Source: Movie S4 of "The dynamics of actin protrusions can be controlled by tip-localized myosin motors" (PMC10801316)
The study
The authors ask how the motor properties of myosins affect thin actin-based protrusions (filopodia in cultured cells, stereocilia in hair cells). They test a hearing-loss mutation in MYO3A, and chimeras in which the MYO3A motor and neck are replaced by those of other myosins while the MYO3A tail is kept.

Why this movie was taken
It is the live-imaging example for one chimera, MYO5.3A (MYO5A motor and first two IQ motifs joined to the MYO3A tail, without the MYO3A kinase domain). COS7 cells were transfected with the GFP-tagged construct about 24 h earlier and filmed by TIRF microscopy at 37 °C, 1 frame per 10 s. Green is the GFP-tagged myosin; actin is not labelled. Single panel, a cropped region. The red circles and line, numbered 1, are a track drawn with the MtrackJ plugin and are not fluorescence. Scale bar (white, top right) 1 µm. No clock is printed; the file repeats frames, with about 10 distinct ones.

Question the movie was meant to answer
Where is the chimeric myosin in a filopodium, and how does the filopodium's length change over time, if at all?

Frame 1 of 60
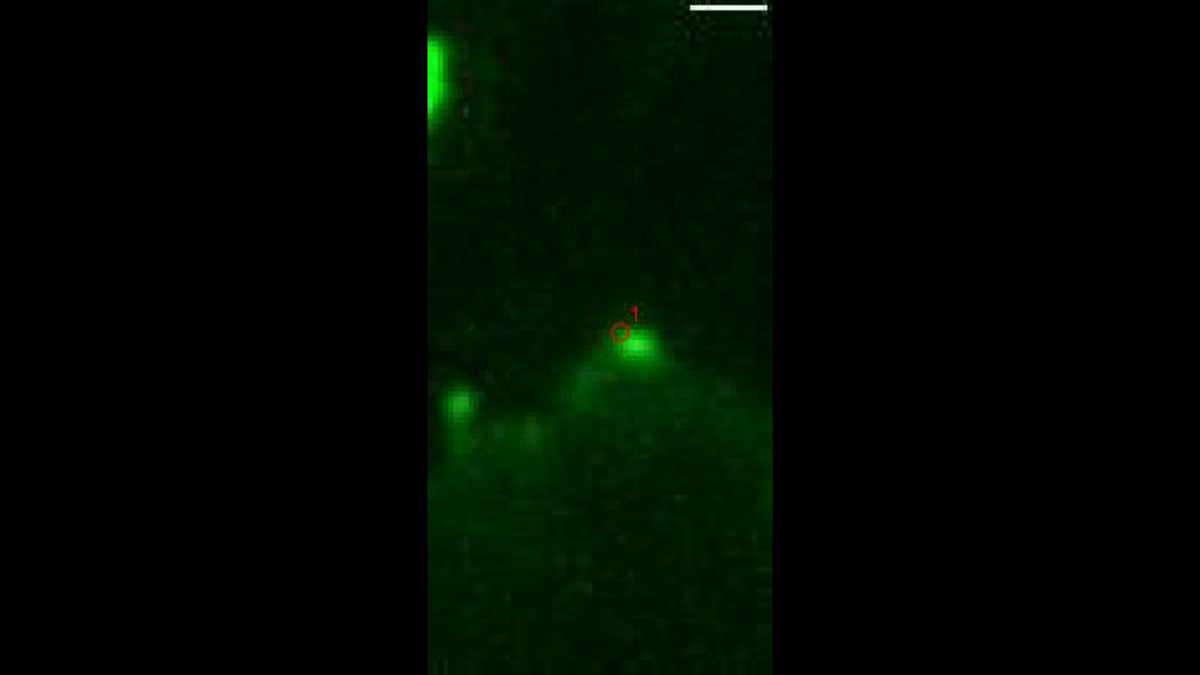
The chimera has gathered in compact clusters at the margin of a COS7 cell, as expected of a motor that collects where actin filaments end. A filopodium is a membrane finger around parallel actin filaments, whose fast-growing barbed ends face the tip. Its length reflects the balance between polymerization there and retrograde flow plus disassembly. The MYO5A motor steps toward barbed ends and spends much of each ATPase cycle bound to actin, but here it has only two IQ motifs, so a short lever arm, and lacks the coiled coil that pairs native MYO5A heads for long walks. The MYO3A tail supplies its own actin-binding site and binding sites for espin isoforms and MORN4 (PMC5992146); MORN4 may tether it to the tip membrane (PMC4379085). The experiment asks whether this different motor can still concentrate the tail at tips and support elongation.

At the start, the tracked cluster, about half a micrometre across, sits almost on the faintly fluorescent cell edge, so its filopodium is probably nascent or very short. A neighbouring cluster caps a weak stalk of signal, resembling a short protrusion, and a much brighter patch lies farther out, perhaps another filopodium's tip. The cytoplasm is dim by comparison, indicating local enrichment. Because actin is unlabelled, tip position must stand in for length, and one frame cannot show whether anything is growing.

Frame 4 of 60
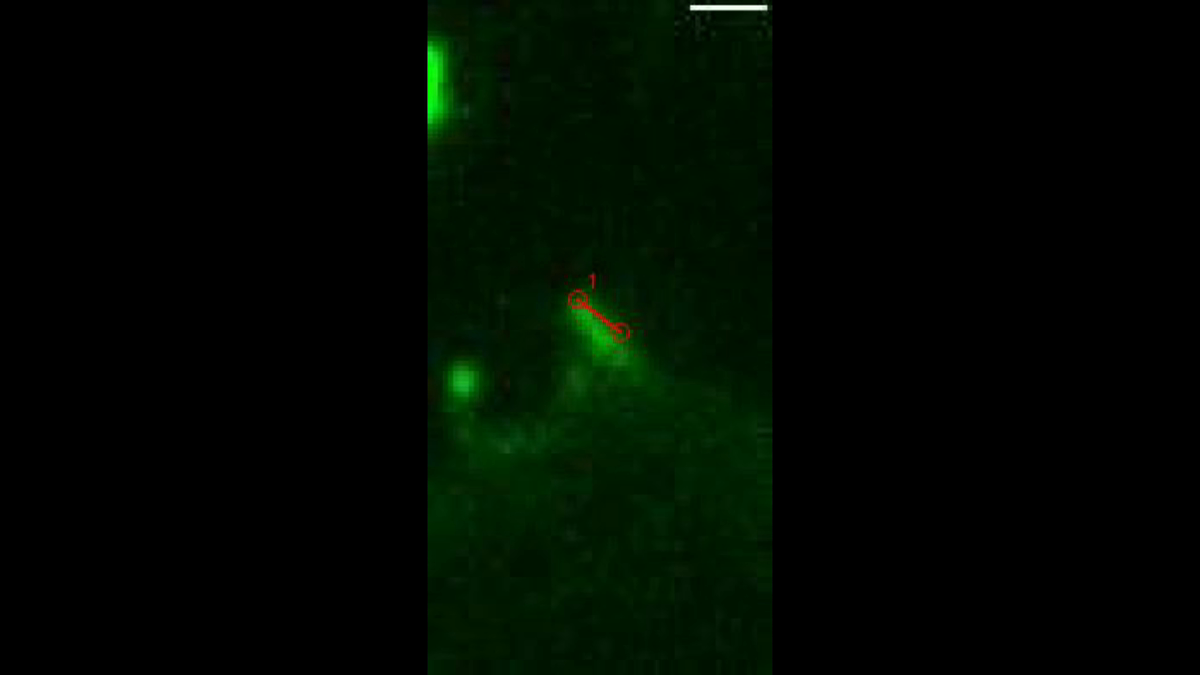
The tracked protrusion is probably elongating, with the chimera spread along it rather than held in one tip spot. The round cluster has become a streak about 1 µm long that points obliquely away from the cell. Its outer end is about 0.7 µm beyond the first track point, and if the single track step spans 10 s, that is roughly 70 nm/s. At about 2.7 nm of filament per added subunit, net growth at that rate would need some 26 subunits per second per filament, fast but plausible. Sideways swinging could account for part of the displacement.

The signal is strongest behind the front. Motors may be lagging along the bundle as they walk outward, or the protrusion may be blurred by movement or tilting out of the TIRF field.

The neighbouring cluster stayed compact and moved outward about 0.3 µm, consistent with a second filopodium lengthening with its motor at the tip. The distant patch did not advance, so drift of the whole field is an unlikely explanation.

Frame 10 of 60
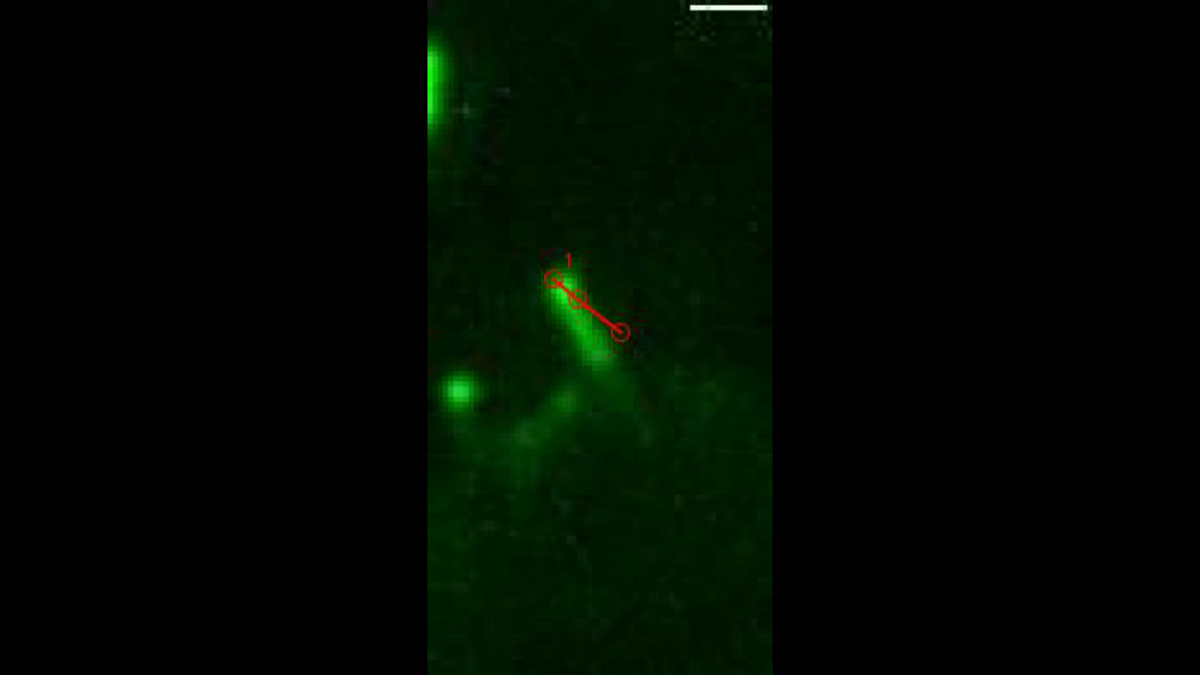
The tracked filopodium is still lengthening, and the chimera now reaches its tip more clearly. The tip advanced about 0.4 µm, and if this track step is again 10 s, that is about 42 nm/s, slower than the 70 nm/s before. The signal now forms a narrow rod about 1.4 µm long, brightest near its outer end but continuous down the shaft. This supports the earlier idea that motors lagged behind the front and then caught up: barbed-end-directed movement faster than the tip extends would load the tip, while the shaft signal probably includes motors in transit or held by the tail's actin-binding site. Better TIRF contact could also brighten the rod.

The rod lies at an angle to the track, its lower part having shifted sideways by about 0.2 µm, so tip displacement probably overstates pure elongation.

The neighbouring cluster slipped back about 0.1 µm, so its outward movement did not continue, yet it brightened by about a fifth, so this protrusion may be gathering motors without lengthening. Between the two, a fainter streak follows the curved cell margin and ends in a small bead beside the filopodium's base, probably motors on edge actin or another protrusion starting.

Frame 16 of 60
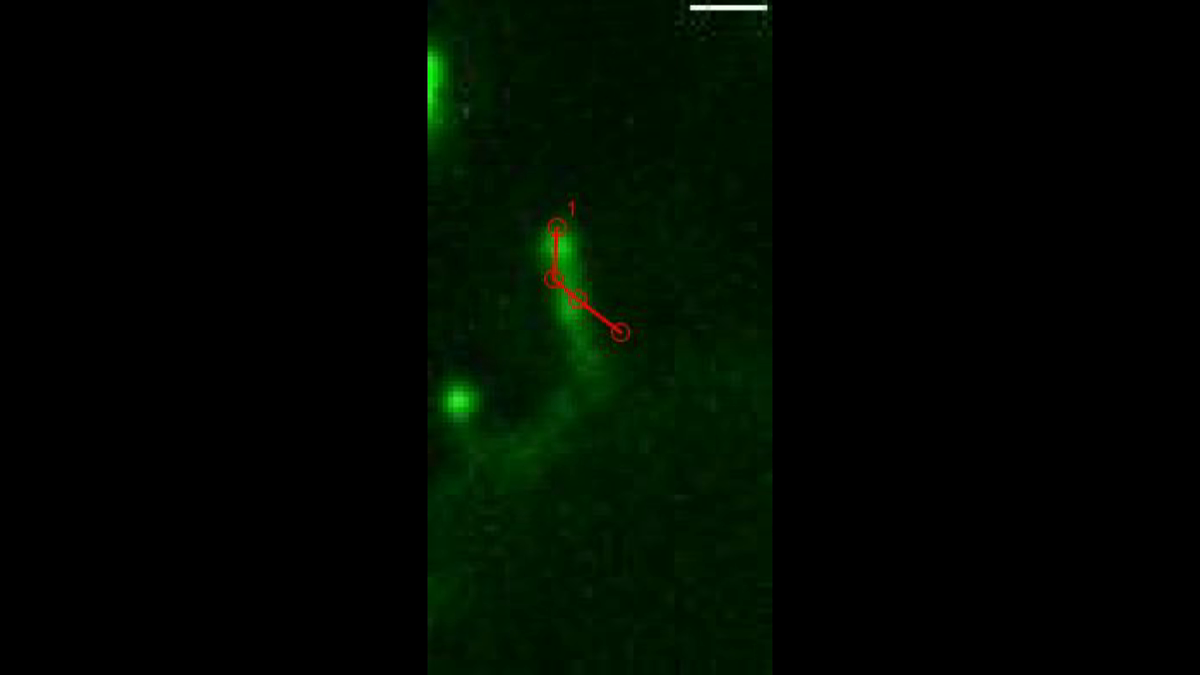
The tracked filopodium has elongated again, and this is the clearest extension so far. Its tip advanced about 0.7 µm, roughly 70 nm/s if the step is 10 s, so the earlier slowing was temporary. This step runs much closer to the shaft's own axis, making sideways swinging a smaller part of it. The neighbouring cluster slipped about 0.15 µm toward the cell meanwhile, which argues against whole-field drift and suggests that each protrusion sets its own balance of assembly and retrograde flow.

The chimera's bright signal moved outward with the tip, while the shaft near the cell dimmed, leaving about 2 µm of traceable, gently curved protrusion. That fits motors walking toward barbed ends faster than they are resupplied from the cell body, though the base may also have lifted partly out of the TIRF field. A second, weaker concentration midway along the shaft could be a trailing group of motors, so tip enrichment remains incomplete.

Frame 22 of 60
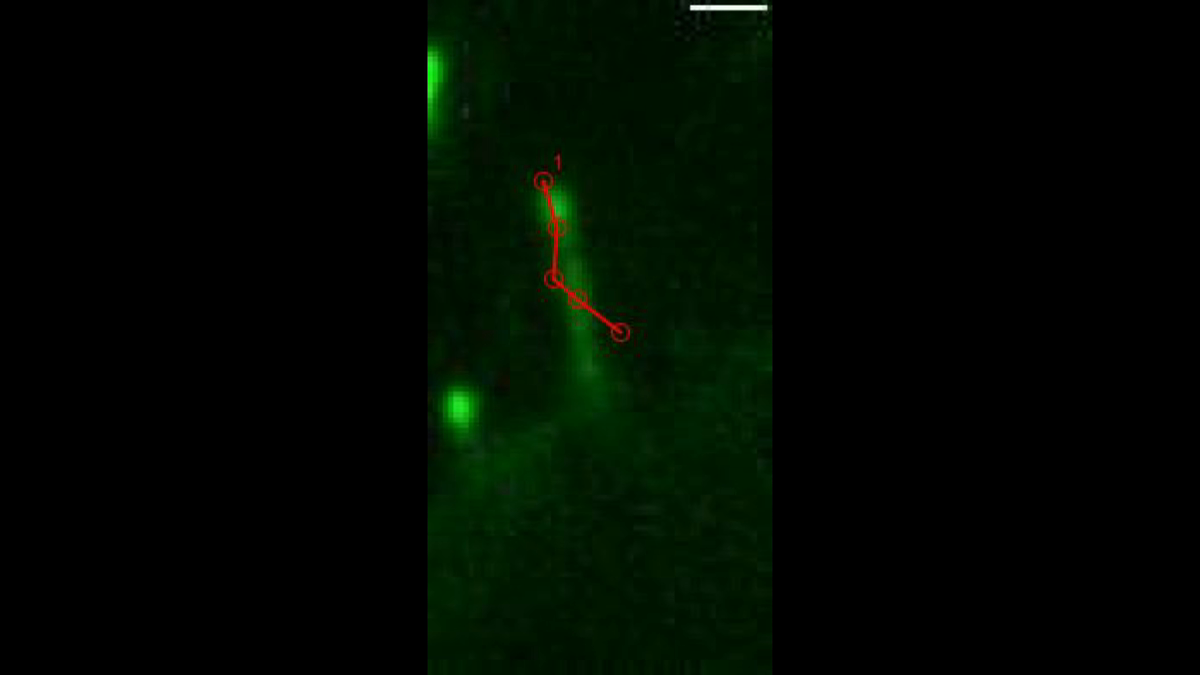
The filopodium keeps elongating at nearly the same pace, and the chimera is now more clearly concentrated near its tip. The tracked end advanced about 0.6 µm, roughly 60 nm/s if the step is again 10 s. The bright motor cluster moved slightly less, about 0.5 µm, and lies a little behind the marked end. Advance was mostly along the shaft, which has straightened and can now be traced for about 2.5 µm, so real lengthening dominates over swinging. Actin assembly at the barbed ends is therefore probably still outpacing retrograde flow.

The shaft has dimmed and the midshaft concentration is weaker, consistent with motors walking forward or spreading along a longer bundle, although tilt away from the coverslip could also dim it. The cluster stays near the advancing end, so the MYO5A motor can apparently keep up with growth, but this alone does not show that it drives it. The neighbouring cluster slipped back about 0.1 µm without dispersing.

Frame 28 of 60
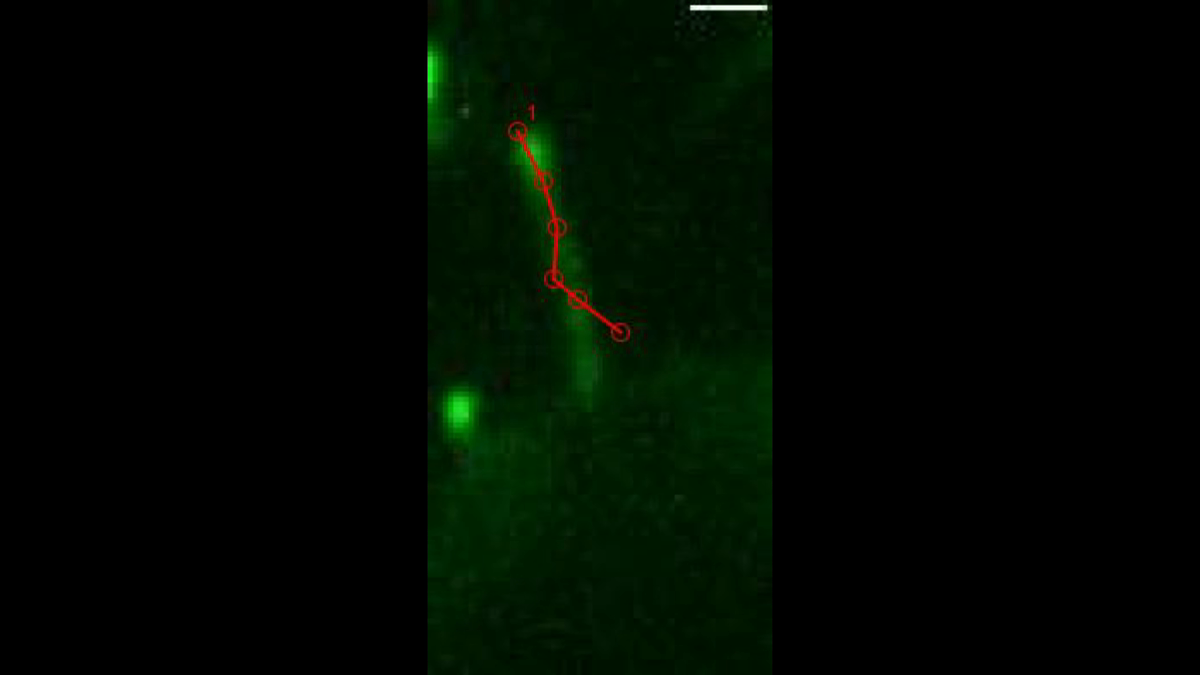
The filopodium is still elongating without slowing, and the chimera travels with its tip. The tracked end advanced about 0.7 µm and the bright motor cluster about 0.8 µm, roughly 70–80 nm/s if the step is 10 s, while the base stayed in place, so the protrusion lengthened to about 3.4 µm rather than sliding outward. Its outer part also bent slightly to one side.

The cluster reaches the visible end, with the track mark lying beside it, so the lag I noted earlier probably came partly from mark placement. Holding position requires motors to match tip growth plus retrograde flow, either by stepping along the bundle or by being tethered at the tip. Two-headed MYO5A fragments walk at about 420 nm/s in vitro (PMC3777900), so speed need not be limiting even with a shortened lever. This chimera lacks MYO5A's coiled coil, however, so its molecules may stay on the bundle through the MYO3A tail's actin-binding site or by acting as a group.

Signal trails behind the cluster and persists near the base, with a dimmer midshaft between. The basal pool may be motors entering or bound along actin, though uneven TIRF contact could create the gap. The neighbouring cluster barely moved, so growth remains specific to this filopodium.

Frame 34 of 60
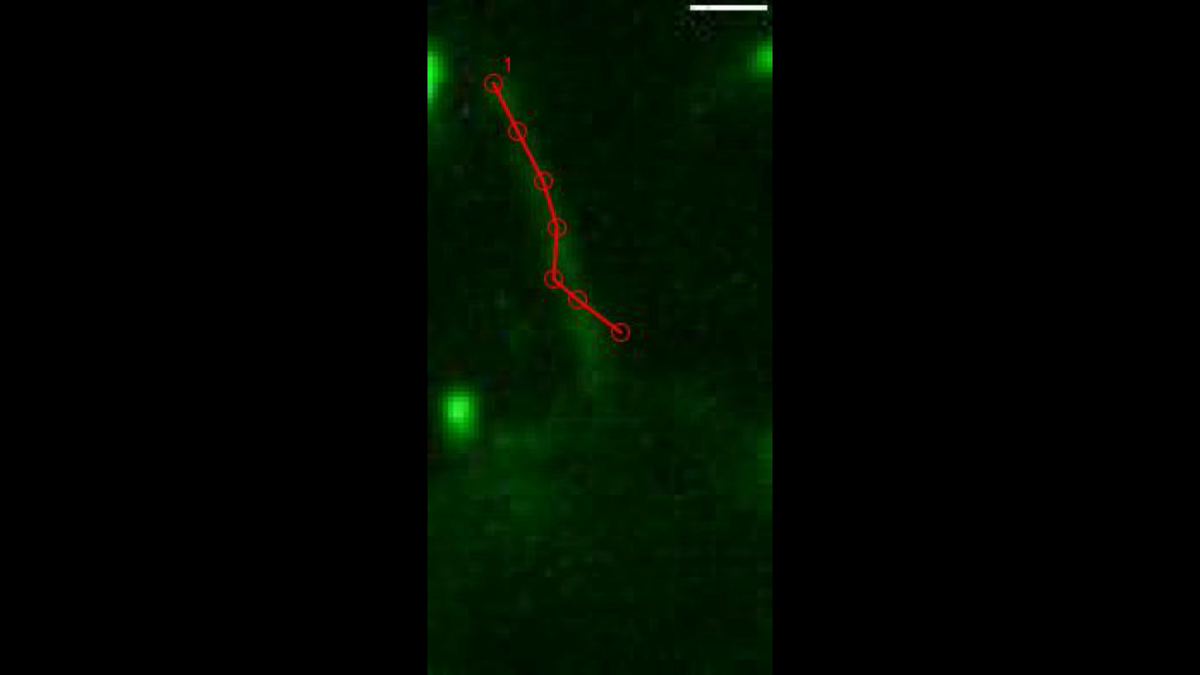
The filopodium probably continued to elongate, but the chimera's tip cluster has almost disappeared, so the evidence for growth is weaker. The tracked end advanced another 0.7 µm along the shaft's line, again about 70 nm/s if the step is 10 s, and a faint residual spot lies close to it, well beyond the last position of the cluster. If that spot is the true tip, the protrusion is now roughly 4 µm long.

The loss is concentrated at the tip, where about three quarters of the signal went, while most of the shaft kept its brightness and only the region just behind the old tip and the lowermost base dimmed. The motors have therefore not simply spread back along the bundle, since the shaft gained nothing. The outer end most likely lifted out of the thin TIRF field while the shaft stayed within it, as a long filopodium readily can. Tip motors releasing from actin and diffusing into the cell body is also possible. The neighbouring cluster stayed bright and in place, which argues against general bleaching or focus loss.

Another bright cluster has appeared at the far edge of the field with a faint shaft leading toward it, perhaps a separate filopodium's tip coming into view or close to the coverslip.

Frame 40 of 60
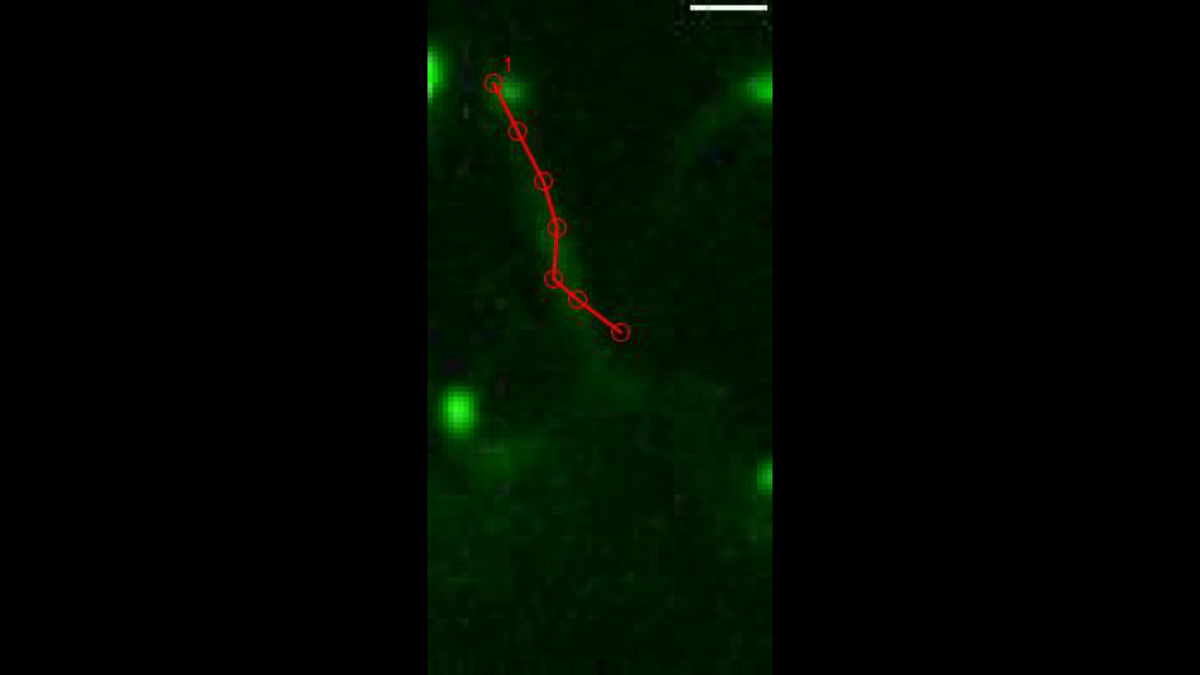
The filopodium has probably paused near its full length, and the chimera is visible at its tip again. A compact cluster, at about 60% of its brightness before the loss, has reappeared within 0.1 µm of the faint spot left in the previous frame, roughly 4 µm from the base. This supports that spot as the true tip and favours the TIRF explanation: the tip probably lifted away and came back toward the coverslip, since wholesale motor release would have required rapid reloading. The cluster lies about 0.25 µm from the last track mark, but the marks have sat about that far from the cluster in earlier frames too, so the offset is no sign of retraction. No track point was added. Barbed-end assembly may now roughly balance retrograde flow.

Signal persists along the middle of the shaft, so some motors remain behind the tip, while the stretch nearest the cell has faded.

The far-edge cluster moved about 0.4 µm cellward, and its faint shaft shifted sideways along with it. This supports a second filopodium and points to swinging as at least part of the movement, rather than simple retraction. Another cluster brightened at the edge of the field near the cell margin, while the neighbouring one held its place.

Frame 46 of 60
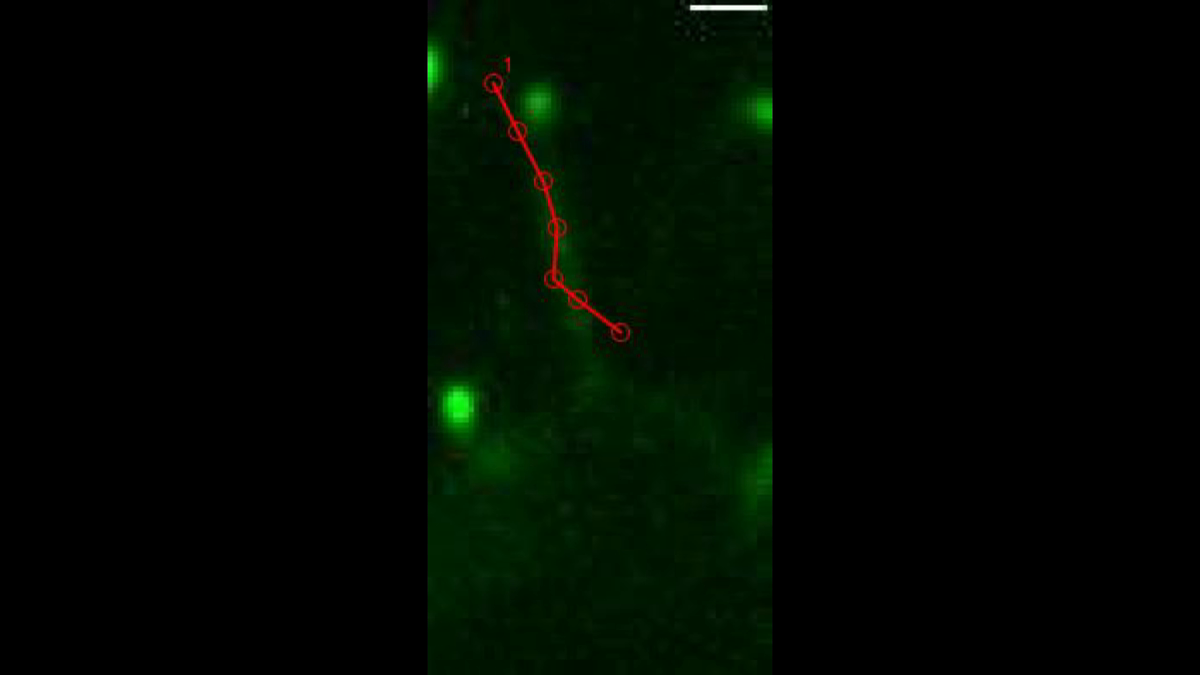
The filopodium has stopped lengthening and is now swinging sideways, with the chimera still concentrated at its tip. The tip cluster moved about 0.4 µm, mostly across the shaft's axis, and lies about 3.6 µm from the base instead of nearly 3.9 µm. This small shortening could be slight retraction, with retrograde flow and disassembly just exceeding barbed-end assembly, or bending and tilt. Growth near 70 nm/s has clearly not resumed, which strengthens the earlier reading of a pause.

The cluster has become about half again as bright, and rounder, while the shaft stays faint. Motors may keep arriving at a tip that no longer runs ahead of them, although closer contact with the coverslip would look the same. Either way, a loaded tip is not extending here, so tip enrichment alone does not guarantee elongation. The neighbouring cluster fits this too: it has brightened to about twice its starting signal while holding nearly the same place.

The far-edge cluster moved another 0.3 µm cellward. Its shaft is now too faint to follow and the field cuts through the cluster, so retraction and swinging cannot be told apart.

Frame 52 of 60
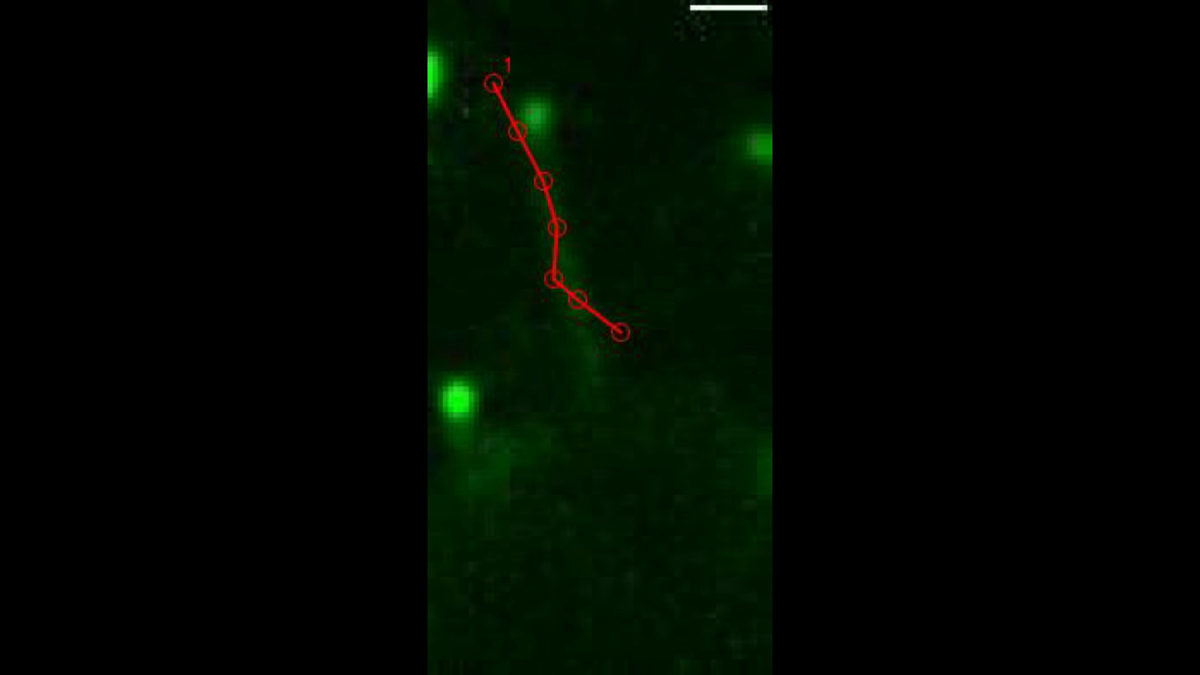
The filopodium has probably begun a slow retraction, with the chimera still capping its tip. The cluster moved about 0.2 µm toward the cell, this time mostly along the shaft, so shortening is a better explanation than the sideways swing that dominated before. If the step is again 10 s, that is just under 20 nm/s, far slower than the earlier growth. In other cells, retrograde flow moves filopodial actin at tens of nanometres per second, so slowed barbed-end assembly could let flow win without abrupt collapse. The shift is only about three camera pixels, however, and tilt could mimic part of it.

The tip cluster kept its brightness and stayed compact, and faint signal persists along the shaft. Motors therefore stay at the tip or keep replenishing it while it withdraws, reinforcing that tip loading alone does not sustain growth.

The far-edge cluster moved another 0.5 µm cellward, by retraction or by swinging, while the neighbouring cluster barely moved, so shared drift is unlikely.

